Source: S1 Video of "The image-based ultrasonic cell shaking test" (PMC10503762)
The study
The authors grow human osteosarcoma MG-63 cells on a transparent plastic (PMMA) strip, inside a PDMS well with a thin layer of medium. The strip is glued at one end to a 20 kHz sonotrode (one cycle is 50 µs) and its length is tuned to resonate lengthwise. Cells are filmed through a microscope with an ultra-high-speed camera.

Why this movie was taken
It is a check of the method. A scratch cut in the plastic (right side of the frame) serves as a reference mark for the substrate; seeded cells lie to its left, including a cluster at the top and a single cell near the centre. Single panel, transmitted pulsed-laser light, 40x; the setup lists a phase contrast objective. No fluorescent marker. Sonotrode at 20% power. Recorded at 500,000 frames per second (2 µs apart); the printed clock runs from 0 to 118 µs over 60 frames. Scale bar 100 µm. Rings in the image are laser interference artefacts.

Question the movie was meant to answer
How do the cells, and different parts of a cell, move relative to the substrate during ultrasonic vibration?

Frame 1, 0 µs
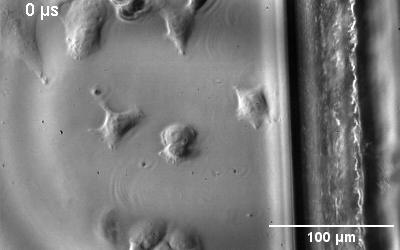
MG-63 osteosarcoma cells sit on a PMMA strip that will shake them lengthwise about 20,000 times a second. Adherent cells like these are known to grip a surface through integrin adhesions tied to actin, with the nucleus and cytoplasm held above as a soft, viscoelastic body. The strip drives the adhesions directly, and the force must pass up through the cytoskeleton. Inertia and drag from the medium could make the upper cell body lag. At 20 kHz the fluid dragged along by the plastic should be only about 4 µm thick, so taller cells may feel more shear from the medium. A 50 µs cycle is far too short for crawling or adhesion remodelling, so any cell motion here should be passive mechanics, with the scratch reporting the substrate's own movement.

The cells differ in how they are attached. The angular cell beside the scratch and the star-shaped cell left of centre are drawn into pointed corners and thin processes, which suggests anchorage under tension. The compact, two-lobed cell or pair near the centre is rounder and probably taller, with less contact, as are some cells at the lower edge. Cell outlines look intact, but one frame cannot show motion or the phase of the vibration.

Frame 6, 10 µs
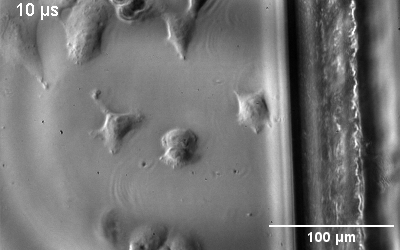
The substrate is carrying the attached cells passively along its vibration axis, which runs parallel to the scratch, but their soft parts start late. The scratch moves about 4.0 µm toward the lower cell group in 10 µs, roughly 0.4 m/s and far beyond anything motors could produce. The far-left cell and the tapered lower tip of the star-shaped cell move with it, so their adhesions transmit the drive at once. The angular cell trails by only about 0.2 µm.

The compact cell's upper lobe has covered about 3 µm, so it trails the plastic by about 1 µm. The star-shaped cell's free upper margin, strung between its long process and opposite corner, has moved under 1 µm and flattens as the tips are carried ahead of it. This is probably viscous resistance of the medium and cytoplasm holding back parts far from adhesions; refraction alone would hardly shift a margin this far. The blurred round body by the lower group stays still, so it may be a cell suspended in the medium or a shadow in the optics. The small stationary dark specks are probably on the optics, so they do not report substrate motion.

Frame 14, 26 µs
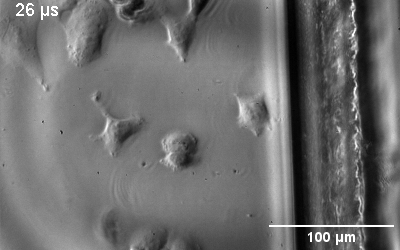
The substrate reaches the end of this stroke at about 20 µs and has already started back by 26 µs, while softer cell parts are still catching up. The scratch gains a further 2.5 µm by 20 µs, 6.6 µm since the start, then returns about 0.9 µm. Speed and viscous drag are lowest at this turn but acceleration is greatest, several thousand g at 20 kHz and this stroke length, so inertial loading of the adhesions should peak here.

The star-shaped cell's lower tip and the compact cell's side spike turn with the scratch, so their anchorage survives the stop. The triangular cell's body turns about 1.5 µs later. The compact cell's upper lobe turns at about 24 µs, when the plastic below it is already retreating, and it loses its stacked ridges as the cleft below sharpens. The star-shaped cell's free upper margin moves over 4 µm in this interval and is still close to its furthest point at 26 µs. Late turning fits soft bodies shearing viscoelastically over bases held to the plastic, although changing refraction could add to the relief changes. The blurred round body stays put.

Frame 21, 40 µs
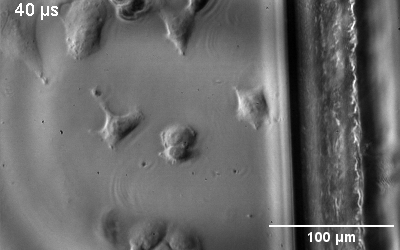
The substrate has reversed and is carrying the attached cells back toward the upper cluster, with their soft parts trailing behind their anchored ends. The scratch returns about 5.6 µm between 26 and 40 µs, fastest near 33 µs at roughly 0.45 m/s, and is slowing by 40 µs. Viscous drag should therefore have peaked near 33 µs, and inertial loading is rising again.

The angular cell and the star-shaped cell's lower tip follow closely, so adhesions transmit force in this direction too. The star-shaped cell's free upper margin returns only about 2.6 µm. Its ends are carried on ahead, so the margin bows into a deep arch where it had been nearly flat at the end of the previous stroke. The compact cell's upper lobe also trails, returning about 5 µm, and becomes a smooth dome beside a rounder lower lobe. The margin bends against the direction of travel, which fits drag and viscous resistance more than simple inertial overshoot, although refraction may still shape the relief. The lower lobe keeps closer to the plastic, as expected of a part nearer its adhesions. The blurred round body again barely moves.

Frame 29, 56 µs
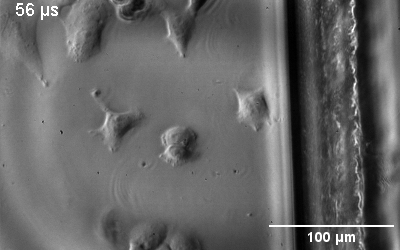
The substrate completes its return stroke and starts the next one toward the lower cell group, and the anchored and soft parts of the cells briefly travel in opposite directions. The scratch turns at about 45 µs, 25 µs after its last turn, as expected for half of a 20 kHz cycle. By 56 µs it lies about 2 µm beyond its 40 µs position, and the anchored tips keep their places on it under the renewed inertial peak.

The compact cell's upper lobe does not turn until about 48 to 49 µs, so it has made almost no net movement since 40 µs. The star-shaped cell's free upper margin keeps moving toward the upper cluster until about 53 µs, ending about 2.6 µm that way while the plastic has gone the other way. Its deep arch therefore opens out again. The compact cell's upper lobe regains its ridged surface, so its earlier smoothing was reversible, and the star-shaped cell's shaded flank lightens. Recovery within a few microseconds fits viscoelastic deformation rather than damage, although refraction could also vary with phase.

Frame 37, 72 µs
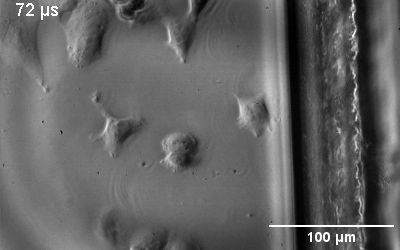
The substrate carries the attached cells through the rest of this stroke toward the lower cell group and turns at about 70 µs, one 50 µs cycle after its first turn at this end. The scratch moves about 4.3 µm, nearly all of it by 66 µs, and the anchored tips and the far-left cell go with it without visible detachment.

The softer parts make up the distance they had lost. The compact cell's upper lobe covers about 5.5 µm and turns only near 73 to 74 µs. The star-shaped cell's free upper margin travels nearly 5 µm; it flattens in mid-stroke, with the tips ahead, and starts to sag again as the plastic stops beneath it. As the stroke ends, the compact cell's upper lobe loses its stacked ridges and turns mottled, as it did at the first such stop. Repetition at the same phase, with the same delay, fits cyclic, recoverable shear of soft tops over held bases, though refraction may add to the relief.

The end of the star-shaped cell's long process now separates into a stationary part and a part that moves about 4 µm with the plastic, so the process is probably anchored and a fixed speck overlaps its tip. The blurred round body stays put.

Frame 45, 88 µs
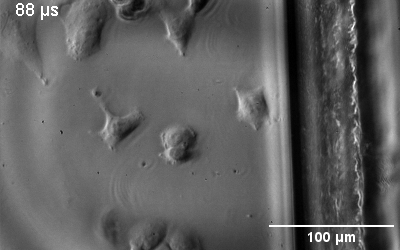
The substrate has reversed again and is carrying the attached cells back toward the upper cluster, and their soft parts fall behind as they did one cycle earlier. The scratch returns about 5.8 µm, covering about 1.5 µm by 78 µs, then speeding up to roughly 0.45 m/s near 83 µs, and is slowing but still moving at 88 µs. Tips and the far-left cell follow it, and outlines stay intact.

The compact cell's upper lobe returns only about 4.4 µm, so it is about 1.4 µm behind the plastic relative to the start of the interval. The star-shaped cell's free upper margin returns only about 1.5 µm and again bows into a deep arch between ends that have moved on. The compact cell's upper lobe smooths into a dome and its lower lobe rounds up, while the star-shaped cell's flank darkens. The arch returning in the same phase favours recoverable deformation of unattached parts over accumulating damage. Phase-dependent refraction would repeat too, so the relief alone cannot measure strain, but the displaced margin is harder to explain that way.

The star-shaped cell's process tip moves back over the fixed speck. The blurred round body still does not follow.

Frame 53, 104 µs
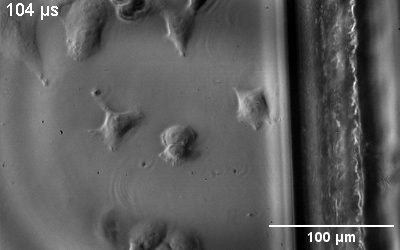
The substrate finishes its return stroke, turns at about 95 µs, and starts carrying the attached cells back toward the lower cell group. The scratch travels about 1.3 µm further toward the upper cluster by 94 µs, then moves back about 2 µm by 104 µs. This turn comes one 50 µs cycle after the one near 45 µs, and the anchored tips still follow without detachment under the renewed inertial peak.

The plastic ends less than 1 µm from where it was at 88 µs, but moving the other way, and the cells lie differently on it. The compact cell's upper lobe has ended almost 2 µm nearer the upper cluster, and the star-shaped cell's free upper margin about 3.5 µm nearer, so its arch has opened. The compact cell's ridges are back and the star-shaped cell's shaded flank has narrowed. Shape therefore depends on direction of motion and not on position alone, which is what viscous lag or drag would give and what a purely positional optical effect would not. Vertical strip motion could also contribute. The star-shaped cell's fine side process sharpens too quickly for growth, so it was already present.

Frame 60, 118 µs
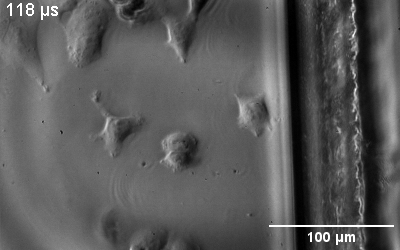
The substrate carries the attached cells through a third stroke toward the lower cell group and is braking when the recording ends. The scratch moves about 5 µm, only about 0.9 µm of it in the last 4 µs, so its next turn is probably near 120 µs, about one cycle after the last one at this end. The star-shaped cell's lower tip, the compact cell's side spike and the far-left cell keep within roughly 0.5 µm of it, with no detachment.

The compact cell's upper lobe is still moving a little faster than the slowing plastic, as a part arriving late should. The star-shaped cell's free upper margin has covered about 3.7 µm, having flattened in mid-stroke as the tips were carried ahead. The upper lobe loses its ridges and turns mottled for the third time at this phase. Over about 2.4 cycles these parts lag and recover without visible damage, which fits viscoelastic deformation above an anchored base, with refraction adding to the relief.

The side process fades again, probably through contrast rather than retraction, and the long process's tip again separates from the fixed speck. The blurred round body never followed the drive.

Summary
Adherent MG-63 cells are carried passively on a plastic strip vibrating at 20 kHz, with their attached parts moving with the strip and their softer parts arriving late. The scratch follows a smooth 50 µs cycle of about 7.2 µm from end to end, turning near 20, 45, 70 and 95 µs and reaching about 0.45 m/s between turns. Inertial loading should peak at the turns, at about 5,800 g, and viscous drag in mid-stroke. Several anchored tips and the far-left cell keep pace with the scratch within about 0.5 µm. The angular cell lags by about 0.7 µs, the triangular cell's body by about 1.5 µs, the compact cell's upper lobe by about 3.5 µs, and the star-shaped cell's free upper margin by about 7.5 µs. That margin flattens on one stroke and arches on the other. The lags and the changes in surface relief repeat over about 2.4 cycles without visible detachment or damage, probably because unattached parts deform viscoelastically over bases held to the plastic. One blurred round body never follows the drive.

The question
The movie answers this well for motion in the plane. Anchored tips move with the substrate: the star-shaped cell's lower tip, the compact cell's side spike and the far-left cell follow the scratch (0, 26, 56, 88 and 118 µs), though a lag of a few tenths of a micrometre could be hidden. Parts of a cell away from adhesions move differently. The compact cell's upper lobe swings about 1.5 µm either way relative to the scratch, while its lower lobe and spike stay close to it. The star-shaped cell's free upper margin swings about 3 µm either way, nearly flat at 16 µs and deeply arched at 40 and 88 µs. Whole cells differ too, the flat far-left cell following most closely. Heights are not measured and refraction affects the relief, so strain through the cell's depth stays unknown.

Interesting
1. The free margin and the upper lobe trail the plastic on both strokes, so cell shape differs between 88 and 104 µs at almost the same substrate position. This fits drag from the medium and viscous loss in the cell more than inertial overshoot. Confidence is high for the lag, moderate for drag or viscosity as its cause. Beads on the cell top and base, media of different viscosity, fixed cells and actin disruption would test it.

2. Anchored tips hold through repeated turns at about 5,800 g. Their adhesions may bear brief loads easily, helped by the cell's small mass. Confidence is high for tip retention here, low for the mechanism. In another set-up, ultrasonic vibration near 20 kHz from below did detach sheets of mouse myoblasts (PMC7289836), so loading direction and duration may matter. Raising the power, lengthening exposure and blocking integrins would show when tips fail.

3. The blurred round body stays still beside moving cells. It may be a cell suspended above the thin fluid layer dragged by the plastic, or a shadow in the optics. Confidence is high that it is uncoupled, low about its identity. Focusing through it, rinsing the well and viability staining would separate these.

